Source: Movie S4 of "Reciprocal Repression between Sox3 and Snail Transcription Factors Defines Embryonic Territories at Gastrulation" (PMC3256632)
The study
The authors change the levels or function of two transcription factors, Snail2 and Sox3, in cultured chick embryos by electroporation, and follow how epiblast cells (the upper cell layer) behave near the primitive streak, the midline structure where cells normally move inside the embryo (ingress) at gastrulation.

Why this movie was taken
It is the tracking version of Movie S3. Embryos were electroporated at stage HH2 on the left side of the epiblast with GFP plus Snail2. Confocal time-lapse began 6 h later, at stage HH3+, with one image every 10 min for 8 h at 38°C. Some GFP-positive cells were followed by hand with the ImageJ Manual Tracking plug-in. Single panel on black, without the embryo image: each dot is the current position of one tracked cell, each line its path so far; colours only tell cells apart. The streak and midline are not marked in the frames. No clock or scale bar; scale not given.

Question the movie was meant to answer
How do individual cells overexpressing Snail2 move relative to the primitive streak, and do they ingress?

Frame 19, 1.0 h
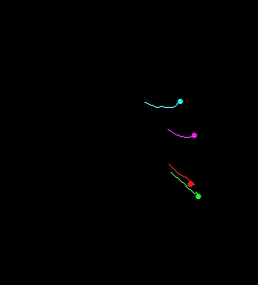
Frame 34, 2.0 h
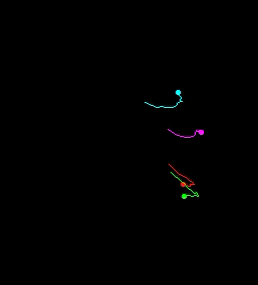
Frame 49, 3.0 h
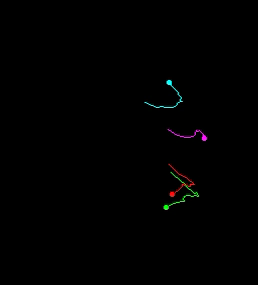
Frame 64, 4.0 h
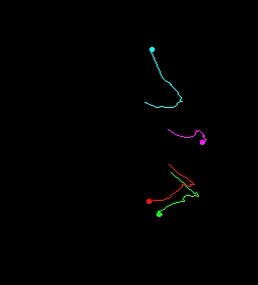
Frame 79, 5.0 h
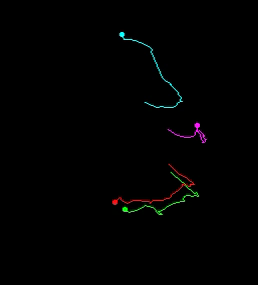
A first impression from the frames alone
The neighbour pair keeps a nearly constant spacing for about 4 h through turning, pausing, release and exchange of leader, then uncouples abruptly. Frames: estimated from the sheets, the distance between the two cells stays at roughly 6 to 9 % of the field width from about 1 to 5 h. In that time both reverse, pause, speed outward and swap leader, and each travels several times that distance. When one stalls at about 3.4 to 4.0 h, the other overtakes it; the stalled cell then surges and the old spacing returns. Between about 5.0 and 5.2 h the spacing roughly doubles, and it keeps growing. Independent random migrants should separate gradually from the start of dispersal. Inference: the pair stays mechanically or adhesively linked (sister cells, a persistent protrusive contact, or a small cohesive mesenchymal group) well after leaving the streak, so full individualisation would come hours after presumed ingression. Forced Snail2 would then not have dissolved cohesion at once. The notes report the later separation but not the long constancy before it.

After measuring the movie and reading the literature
Two gastrulating neighbours stay close, then part
One pair of tracked chick cells stayed near each other for about four hours while turning back from the embryo's midline and then parted within about ten minutes, but a control pair also stayed close and nothing measured shows that the two cells were attached.

Cells about to form mesoderm move to the primitive streak, leave the epiblast and migrate outward. The first reader noticed that two neighbouring Snail2 cells kept their spacing through this journey and proposed that they stayed attached. Attachment, sisterhood and cadherins cannot be tested in these movies.

What is seen is one pair. From 1 to 5 h its spacing stays between 10 and 20 pixels while each cell travels 94 pixels, and the cells swap leader. Spacing is not constant: about 11 pixels near the streak, 15 during early outward movement, then wider swings. Between frames 79 and 81 it jumps from 12.6 to about 27.5 pixels; one hidden dot was read by eye.

The tracks register exactly onto the fluorescence movie. At 1.0-2.8 h the dot is no brighter than its surroundings at 10 of 12 positions for red and 7 of 12 for green. At 3.0-5.0 h it is brighter at 13 of 13 and 12 of 13. Only the last two hours can therefore be checked.

Two hours of close spacing is ordinary here: 163 of 283 automatic pairs do the same. Four hours inside both limits is not: 1 of 25 pairs, although 15 of 25 stay close enough. That tracker recovered these cells poorly, and the band was chosen after looking. Resampling the pair's own steps gives the same split: staying close is common (16-21%), keeping both limits is rare (0.5-5%).

The two cells share direction over an hour but correlate weakly over ten minutes, and their relative position wanders almost linearly with time. From 2.8 to 5.0 h a gap of low GFP lies between them at 14 of 14 positions. A thin contact is not excluded.

Among comparison movies, one GFP-only pair stays close through turning and outward movement, less evenly (5-21 pixels). A Sox3-plus-Snail2 pair is steady mainly before its turn, then opens and closes. One control pair is enough to say that closeness does not require Snail2, not that Snail2 has no effect.

The trigger for parting is untested. Cells speed up after 5 h, but local expansion at the parting step was unremarkable, against my first reading that loosening tissue separates them.

The source paper plots these tracks in Figure 4G; the passages I read do not discuss spacing, and the supplement has no tracking data. A 2025 chick study already shows neighbours sharing direction while separating linearly, and a 2012 review describes contacts made and broken during collective migration. I judge shared movement about 70% likely, tracking artefact 15%, and a lasting bond 12%.

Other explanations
1. Adhesive or protrusive link, or sister cells, released at about 5.1 h (about 12%). For: both limits held for 4 h (1 of 25 automatic pairs; P=0.005-0.05), overtaking followed by return, no tissue expansion at the parting step. Against: weak 10-min coupling, about 100 degrees of rotation, and no bright GFP bridge: at 14 of 14 positions from 2.8 to 5.0 h the darkest point between the cells is at most 30% of the dimmer cell, above background. Cytoplasmic GFP at this resolution cannot exclude a thin contact.
2. Manual-tracking artefact (about 15%): identities guessed through the streak. For: dots on dark pixels at 1.0-2.8 h; 15-16 px red steps at 4.1 and 5.1 h. Against: 13 of 13 and 12 of 13 dots lie on brighter pixels at 3.0-5.0 h, where the pair is still close.
3. Snail2-specific incomplete individualisation (about 3%). Against: the one usable GFP control pair also stays close. One pair per condition cannot measure a difference.

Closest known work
PMC12578438 (eLife 2025; passages read) is nearest: tracked chick mesoderm cells align with neighbours (decay length about 57 µm), touch through N-cadherin in a changing meshwork, and pairs initially in contact separate with mean squared relative distance linear after about 10 min. Same: shared direction, changing relative position, linear relative spread. Differs: many cells, no Snail2, no single-pair band and release.
PMC3394114 (review 2012; passages read): ingressing chick cells are in close contact and migrate collectively while frequently making and breaking contacts. No pair-distance plot.
PMC3256632 (source; passages read): same tracks, no spacing analysis.
PMC6450669 and PMC4838233: search results only, not opened.
Left as new: only the two-sided 4 h band of one pair, of which 2 h can be checked.

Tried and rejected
Constant spacing across all 4 h: spacing rises from about 11 to 15 px, then swings. S12 as a repeat through turning: withdrawn, its steady part is almost all before the turn. Tissue loosening as the trigger: withdrawn, local divergence at the parting step is unremarkable. Tight locking: no support from 10-min correlations. Identity swap at frame 81: exchanging identities gives no shorter match. Separation as permanent uncoupling in general: the S12 pair reopens and closes. Optical flow as a full account: large residuals, misses the separation.

